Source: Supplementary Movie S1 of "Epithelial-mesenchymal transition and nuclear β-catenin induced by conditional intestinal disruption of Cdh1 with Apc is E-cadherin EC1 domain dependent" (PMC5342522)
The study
The authors delete the adhesion protein E-cadherin (gene Cdh1) together with the tumour suppressor Apc in mouse intestine and in cultured intestinal adenoma organoids, and examine cell adhesion, cell shape and β-catenin.

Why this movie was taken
If it is S1, it is a crude control for loss of calcium-dependent adhesion. Adenoma organoids lacking Apc but with unrecombined floxed Cdh1 (Apc Δ/Δ Cdh1 fl/fl) are exposed to the calcium chelator EDTA. Organoids are grown from mouse adenoma cells in Matrigel. Single greyscale panel, apparently transmitted light, with no fluorescent marker visible. The methods give a 10x objective and one image every 2 min, with imaging between 24 and 72 h; the exact span of this file is not stated. About 298 distinct frames; no clock or scale bar in the frames shown.

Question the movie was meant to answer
How do the shape of the organoid and the arrangement of its cells behave over time under this treatment?

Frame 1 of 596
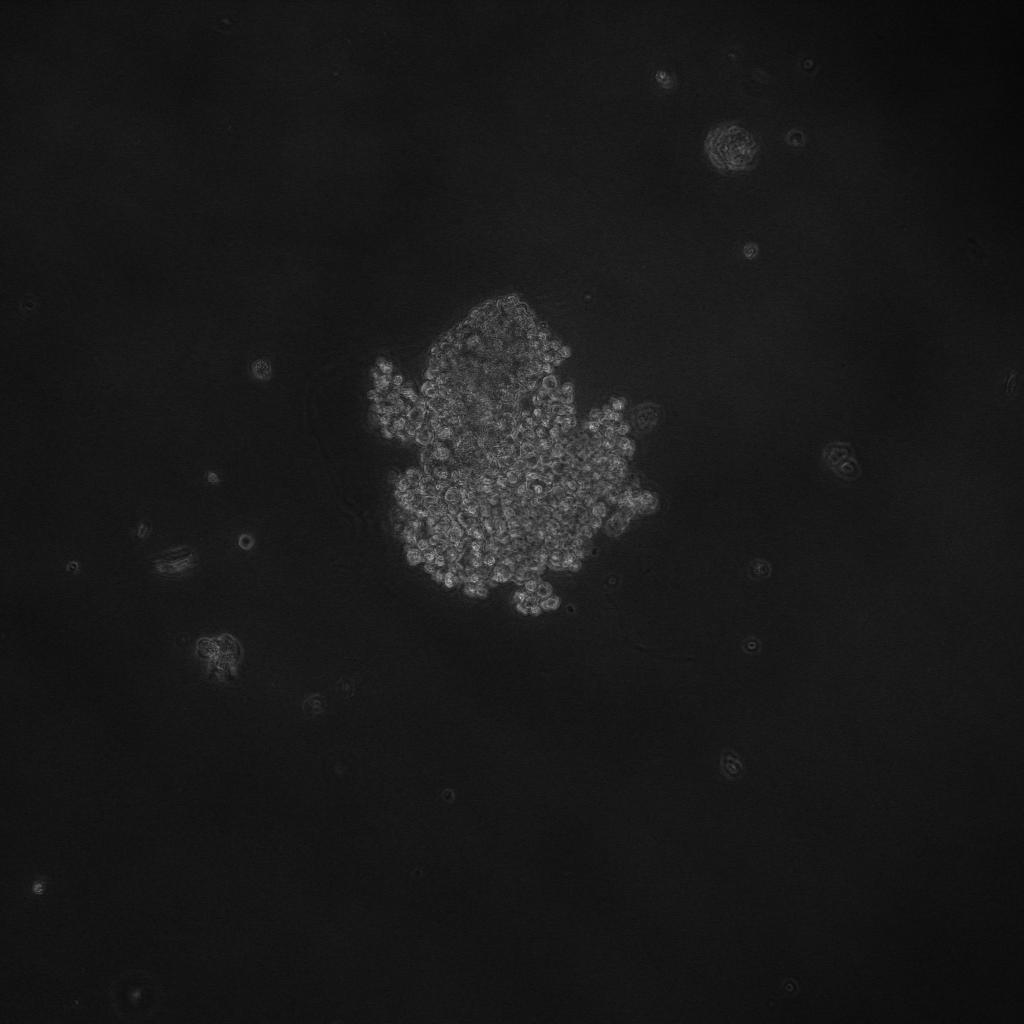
The adenoma cells in this organoid are intestinal epithelial cells that have lost Apc, so β-catenin should escape destruction and keep Wnt target genes on, letting them grow in Matrigel as self-renewing epithelium. In other work such organoids are typically smooth, hollow cysts: E-cadherin on neighbouring cells binds through calcium-stiffened extracellular domains, and catenins couple it to a contractile actin belt that flattens cell borders and seals the sheet around a lumen. If this is the EDTA control, Cdh1 is still intact and the chelator removes the calcium that E-cadherin needs, testing whether adhesion alone holds this architecture together.

The tissue already lacks that architecture. Unlabelled, its cells stand out by refraction as individual rounded, bead-like bodies, most clearly along the ragged margin, where knobs of cells protrude and one small group hangs by a narrow attachment. No smooth outer wall or clear lumen is visible, although the denser upper part, where single cells are hard to resolve, may keep tighter contacts or simply be thicker. Rounding suggests cortical tension is outcompeting adhesion, yet the cells still cohere as one mass. EDTA may already have acted, but dissociation during passaging could leave a similar clump; the scattered single cells and small clusters nearby fit either.

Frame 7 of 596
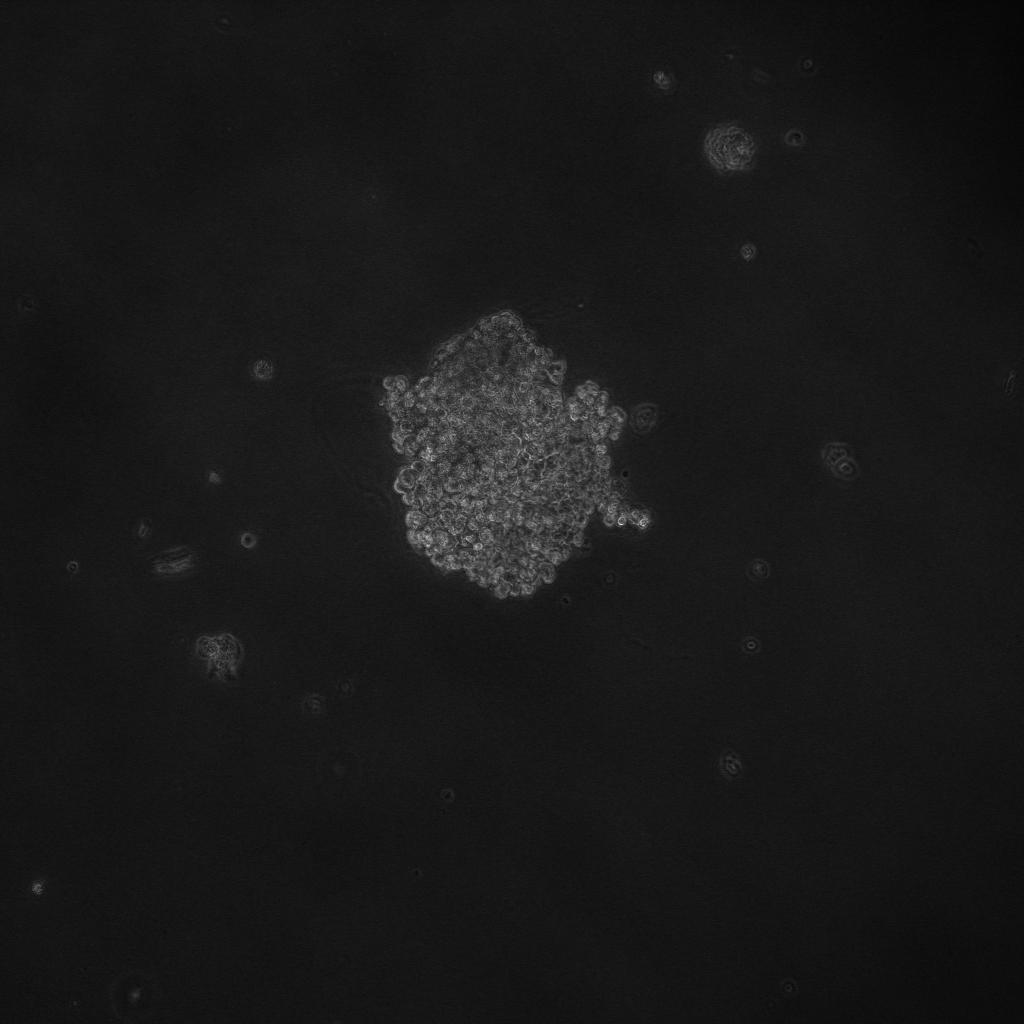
The adenoma cells are pulling together rather than coming apart: the clump compacts, fastest in its first few frames, and its projected area falls by about 15%, as expected when neighbouring cells extend their contacts and cortical actomyosin draws the surface in. The notch on one flank closes, the hanging group at the base is absorbed into the main mass, and the side knobs are drawn inward. Nearby isolated cells hardly move, so this is the tissue's own contraction rather than drift or general gel collapse. In the interior, thin angular borders replace some bead-like outlines, suggesting that rounded cells are flattening against each other.

Simple loss of adhesion would loosen the mass, so this weakens my earlier suggestion that EDTA was doing so. Intact E-cadherin re-engaging after dissociation, perhaps once calcium was restored, would explain it. Yet contraction does not rule chelation out: in intestinal epithelial monolayers, calcium depletion itself makes perijunctional actin contract into rings as junctions disassemble [PMC1444913]. Reattachment is uneven: one side group remains on a thin stalk, and many marginal cells stay rounded.

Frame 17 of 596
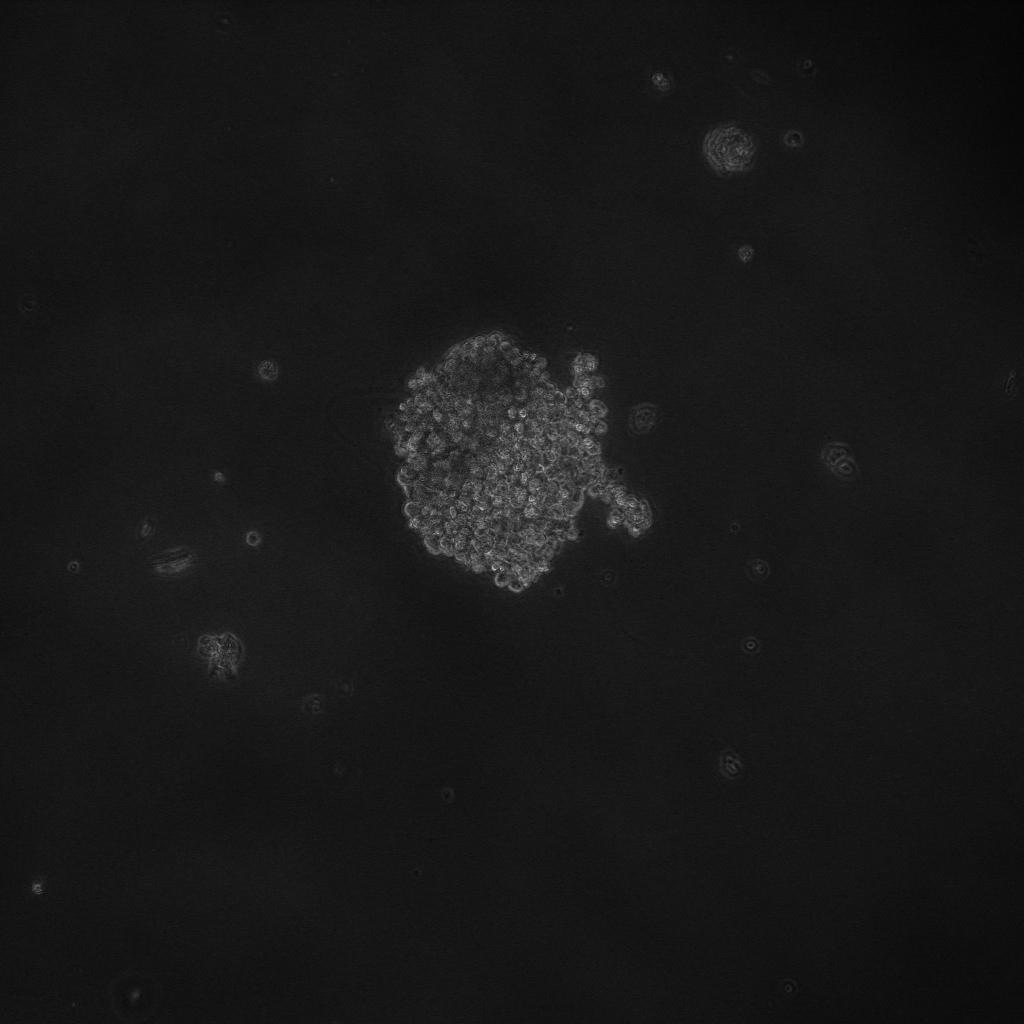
The adenoma cells keep contracting as one cohesive tissue: the pointed end rounds off, the knob on the flank opposite the stalk is drawn in, and the outline shrinks steadily. The pull on the surroundings is one-sided. Small bodies off the flank opposite the stalk, and some beyond the pointed end, shift toward the mass by a fraction of a cell diameter. Others just as near on the stalk side and below barely move. This refines my remark that neighbours hardly move, and suggests the cells are pulling on the Matrigel, probably through integrins and actomyosin, mainly where the mass is gripped by gel.

A darker zone where single cells are hard to resolve spreads from the rounded end into the interior. Tighter contacts could reduce refraction at cell borders, but so could thickening of the mass; nothing yet shows a lumen. Elsewhere cells again look like separate beads, so the border flattening I inferred earlier is not secure.

The stalked group becomes a fuller cluster while its neck persists, and the knob above it narrows into a finger. These cells probably hold each other well but are poorly integrated with the main mass. Continued cohesion still argues against effective calcium removal.

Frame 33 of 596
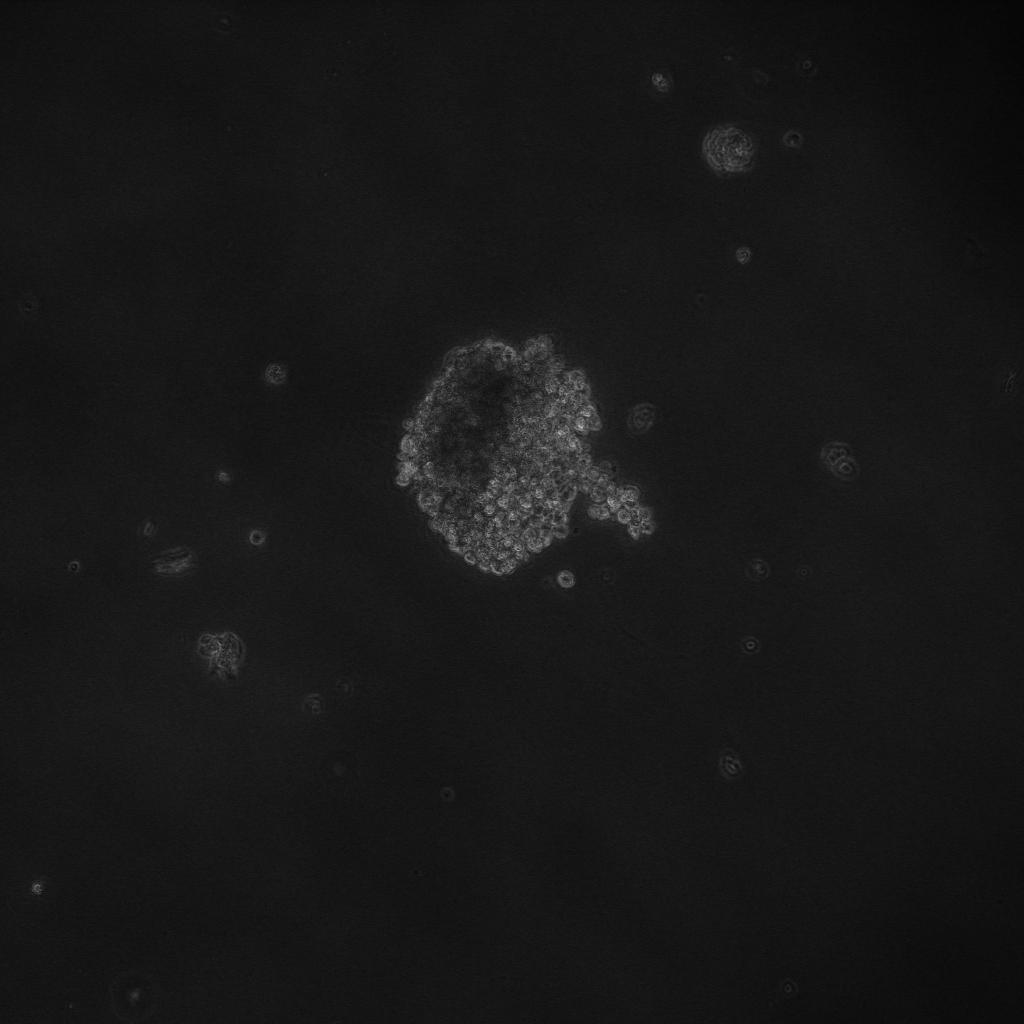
The adenoma cells are compacting from one side. A zone where cell outlines merge spreads from the rounded end down the flank opposite the stalk, and the margin beside it smooths into a thin, continuous contour. Cells there are probably extending cadherin contacts and flattening together under actomyosin tension, although local thickening would also darken this zone. It is not evidence of a lumen. Toward the stalk and lower end, cells remain beaded, so adhesion probably matures unevenly.

The finger above the stalk merged early with the main mass, so I was wrong to group it with the poorly integrated cells. A knob then bulged from the opposite flank and was pressed flat again. The stalked group stretched, then shortened, without separating. One cell at the lower margin did detach and stayed behind as the mass retracted; a weakly attached or dying cell could do this, so it is not a sign of general loosening. Small bodies on the smoothing side keep creeping inward, which fits continued pulling on the gel.

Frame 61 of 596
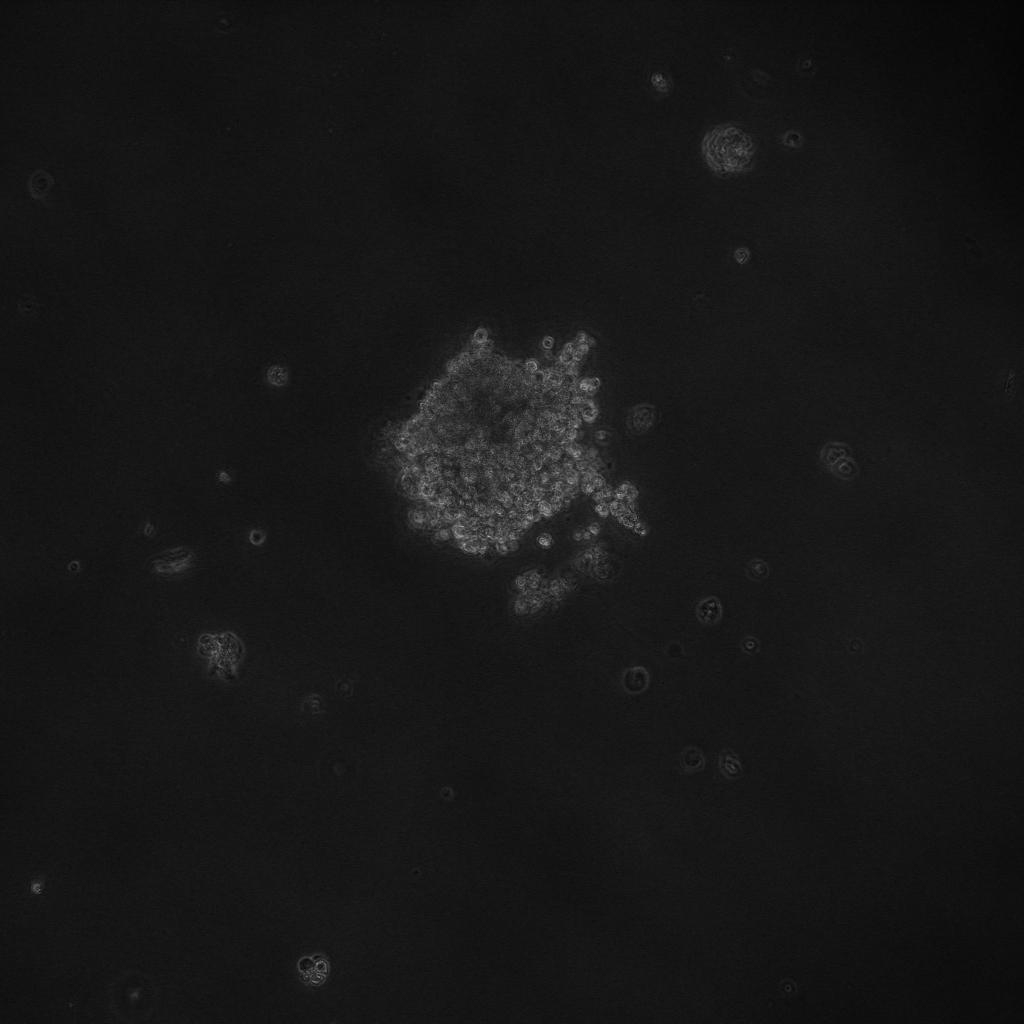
The adenoma tissue switches from compaction to shedding. It first keeps drawing in, then late in the interval the margin roughens: a finger and single rounded cells protrude beside the upper end, and a loose cluster appears at the lower margin and separates. That cluster was slightly out of focus, so it may come from the hidden face of the mass. The merged zone shrinks and its thin contour breaks into beads, so my reading of maturing adhesion there no longer holds; those contacts, if they formed, did not last.

This revives effective calcium removal, which I had argued against. Cadherins losing calcium would let cortical tension round cells and pull weak contacts apart, and the earlier contraction could be tension acting while contacts still held. Cell death with extrusion could also shed cells. Most of the mass and the shortened stalked group still cohere, so the loss is partial.

New rounded bodies appear farther off, and one shifts markedly while its neighbours stay put, so some are probably floating free rather than held in gel.

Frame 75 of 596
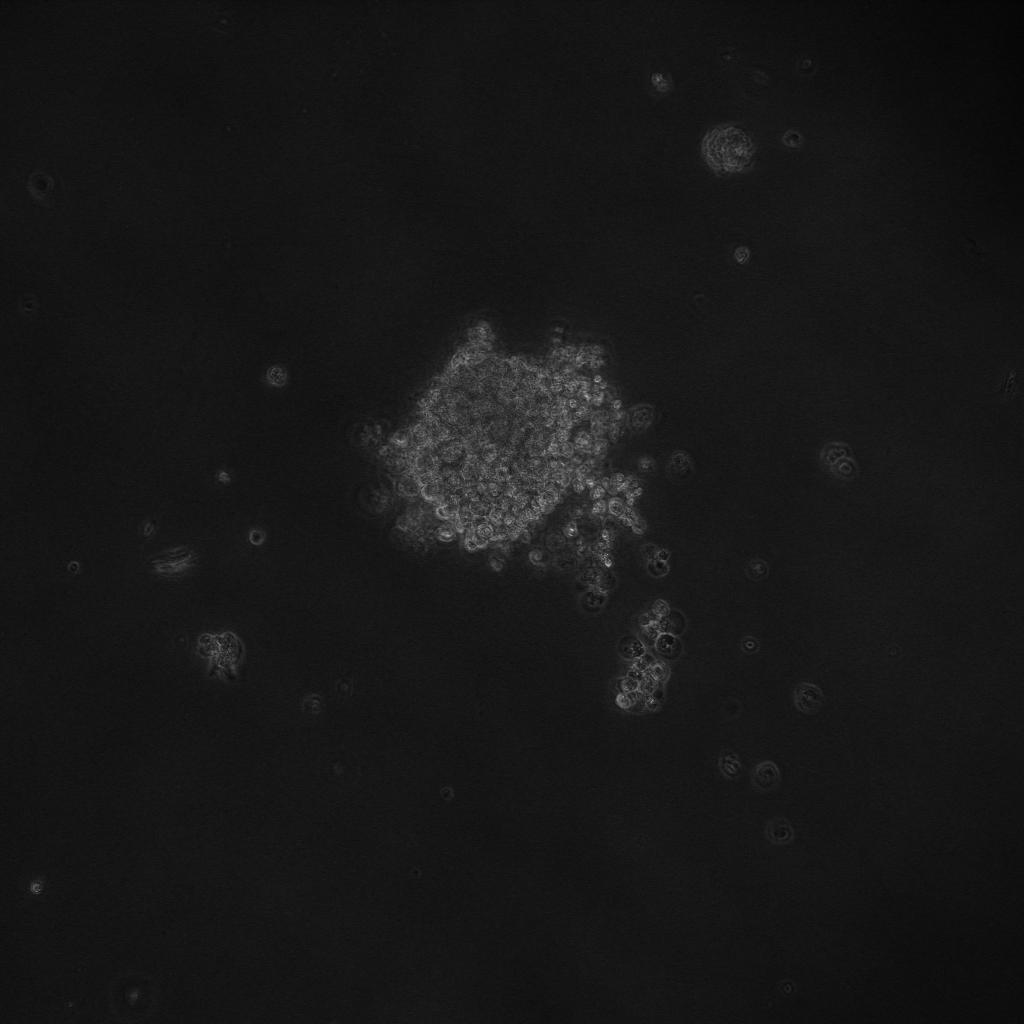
The adenoma tissue is now losing cells on several sides, and compaction has given way to spreading. Rounded cells loosen across the flank between the upper finger and the stalked group, pushing that margin outward, while blurred cells, probably out of focus, appear on the opposite flank. More cells then spill from the lower margin beside the stalked group. Cortical tension rounding cells as cadherin bonds weaken would explain this, so it strengthens the case for calcium removal; dying cells being expelled remains possible.

The loose cluster near the lower margin swings down and outward as a linked string, sharpens into beaded cells as it travels, and then stays nearly still. It covers several cell diameters in about three frames, some 6 min at the stated rate, which is far too fast for crawling and suggests sinking to a lower plane. Several free cells drift the same way past stationary neighbours, so gravity or fluid flow through softened gel is likely. A short cell chain reaches the group, probably by drifting rather than adhering anew.

The core still coheres, and the stalked group stays attached, so separation is mainly peripheral.

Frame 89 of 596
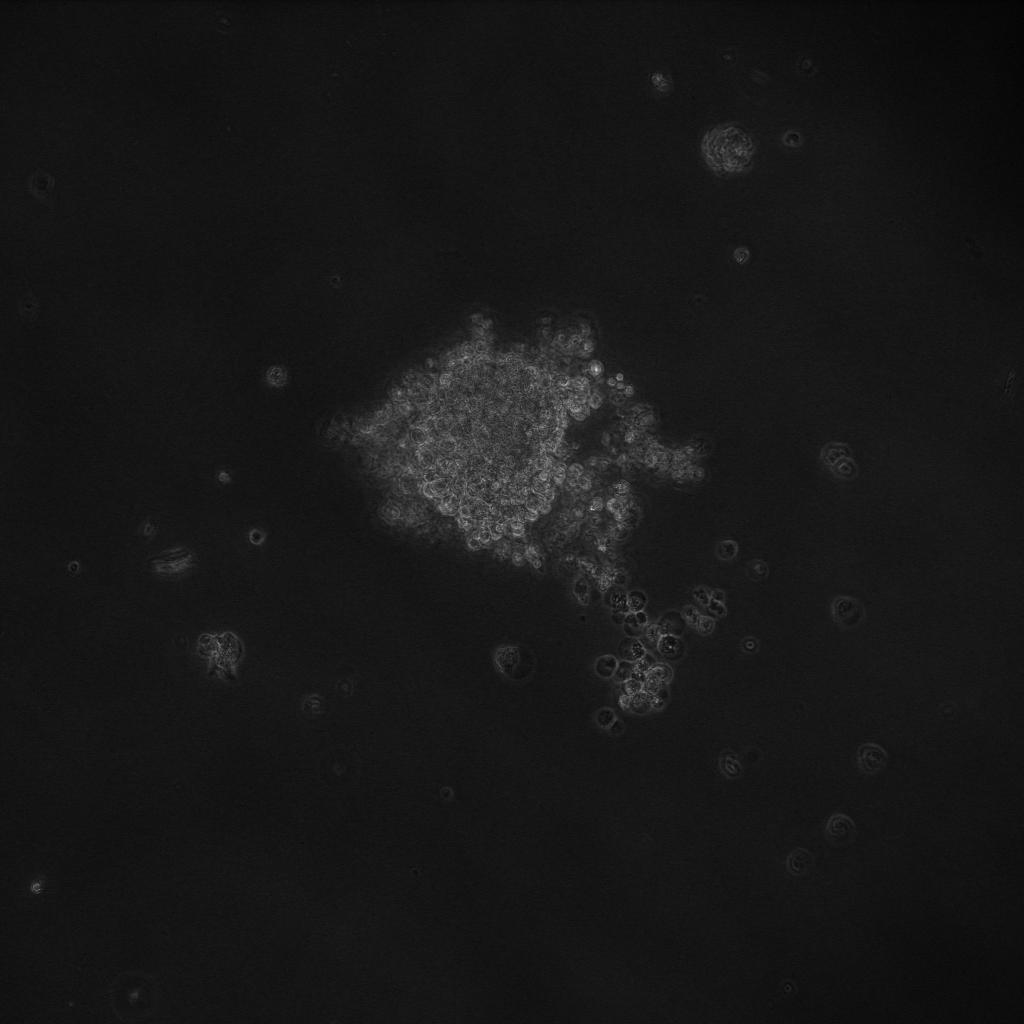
The adenoma tissue now comes apart along a deeper plane, so I was too narrow in calling the separation mainly peripheral. Early in the interval a gap opens on the flank above the stalked group, and a strip of cells swings outward as one connected arm, still joined near that group, then moves little. At the stated rate this takes only minutes, which suits abrupt bond failure better than crawling. Contacts within the arm outlast those to the core, so adhesion is probably weakening unevenly, as expected with cadherins losing calcium under tension; matrix release or cell death could contribute.

On the opposite flank and lower margin, blurred cells spread into a loose skirt around a compact, rounded core that still holds.

Rounded cells also leave singly and in small clusters. Some settle against the detached group and stay, perhaps caught on a shared surface rather than re-adhering; others drift away in the same direction as before, past fixed neighbours, which again suggests passive transport.

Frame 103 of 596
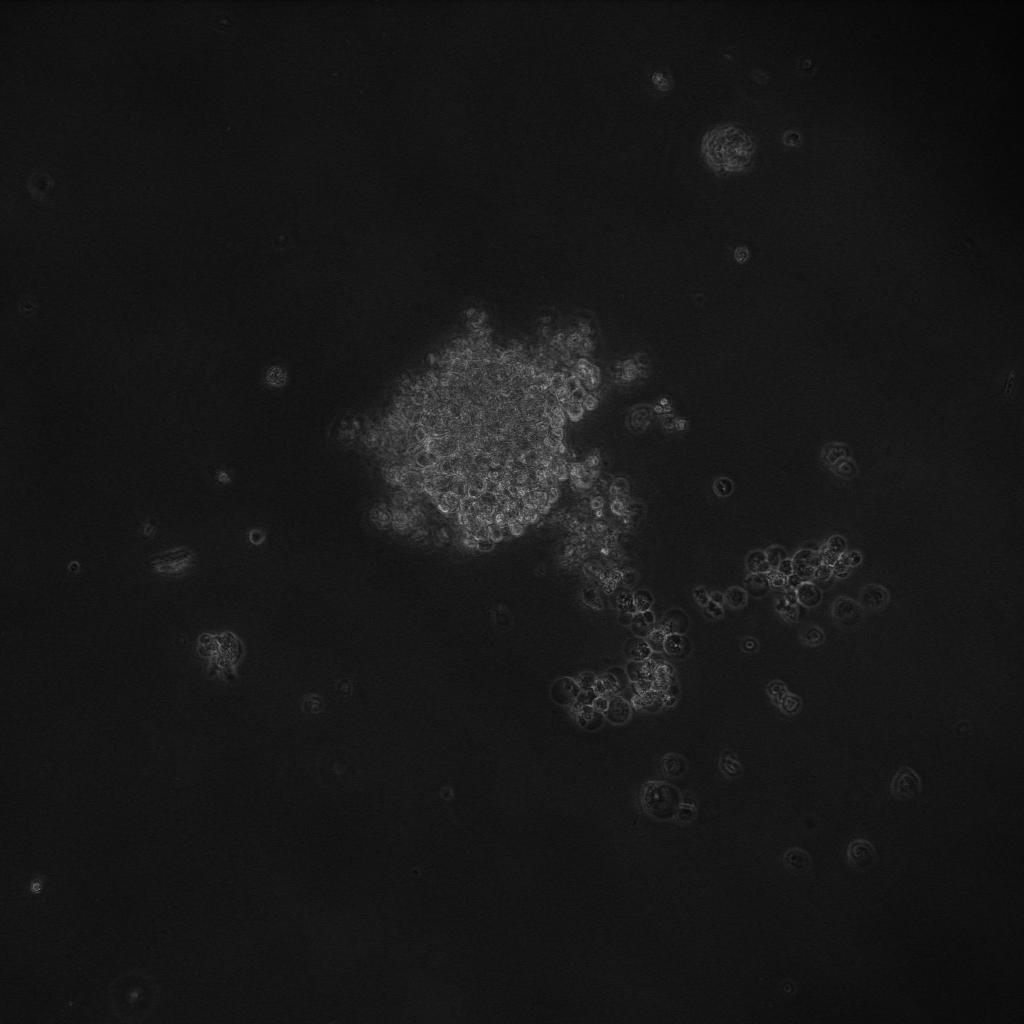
The adenoma tissue now sheds whole cell groups, leaving a rounder core. The arm first holds, then most of it tears free as a cluster, turns and drifts away with its cells still linked; the short strip left beside the upper flank soon separates too. This strengthens the idea that cell-cell bonds fail unevenly, some pulling apart while others last, as partial calcium loss would allow. Weakened matrix or dying cells could still contribute.

A clump also leaves the lower margin, where the core now ends in a smoother edge, and a similar group, probably the same cells, comes to rest against the detached group. The drifting arm's cells sharpen from a blur into distinct rounded bodies as they leave, so they are probably sinking to the settled cells' plane; this favours gravity-driven settling over crawling.

The skirt thins, yet the core stays packed and the stalked group attached. Distant clusters do not move, so they are probably still held in gel.

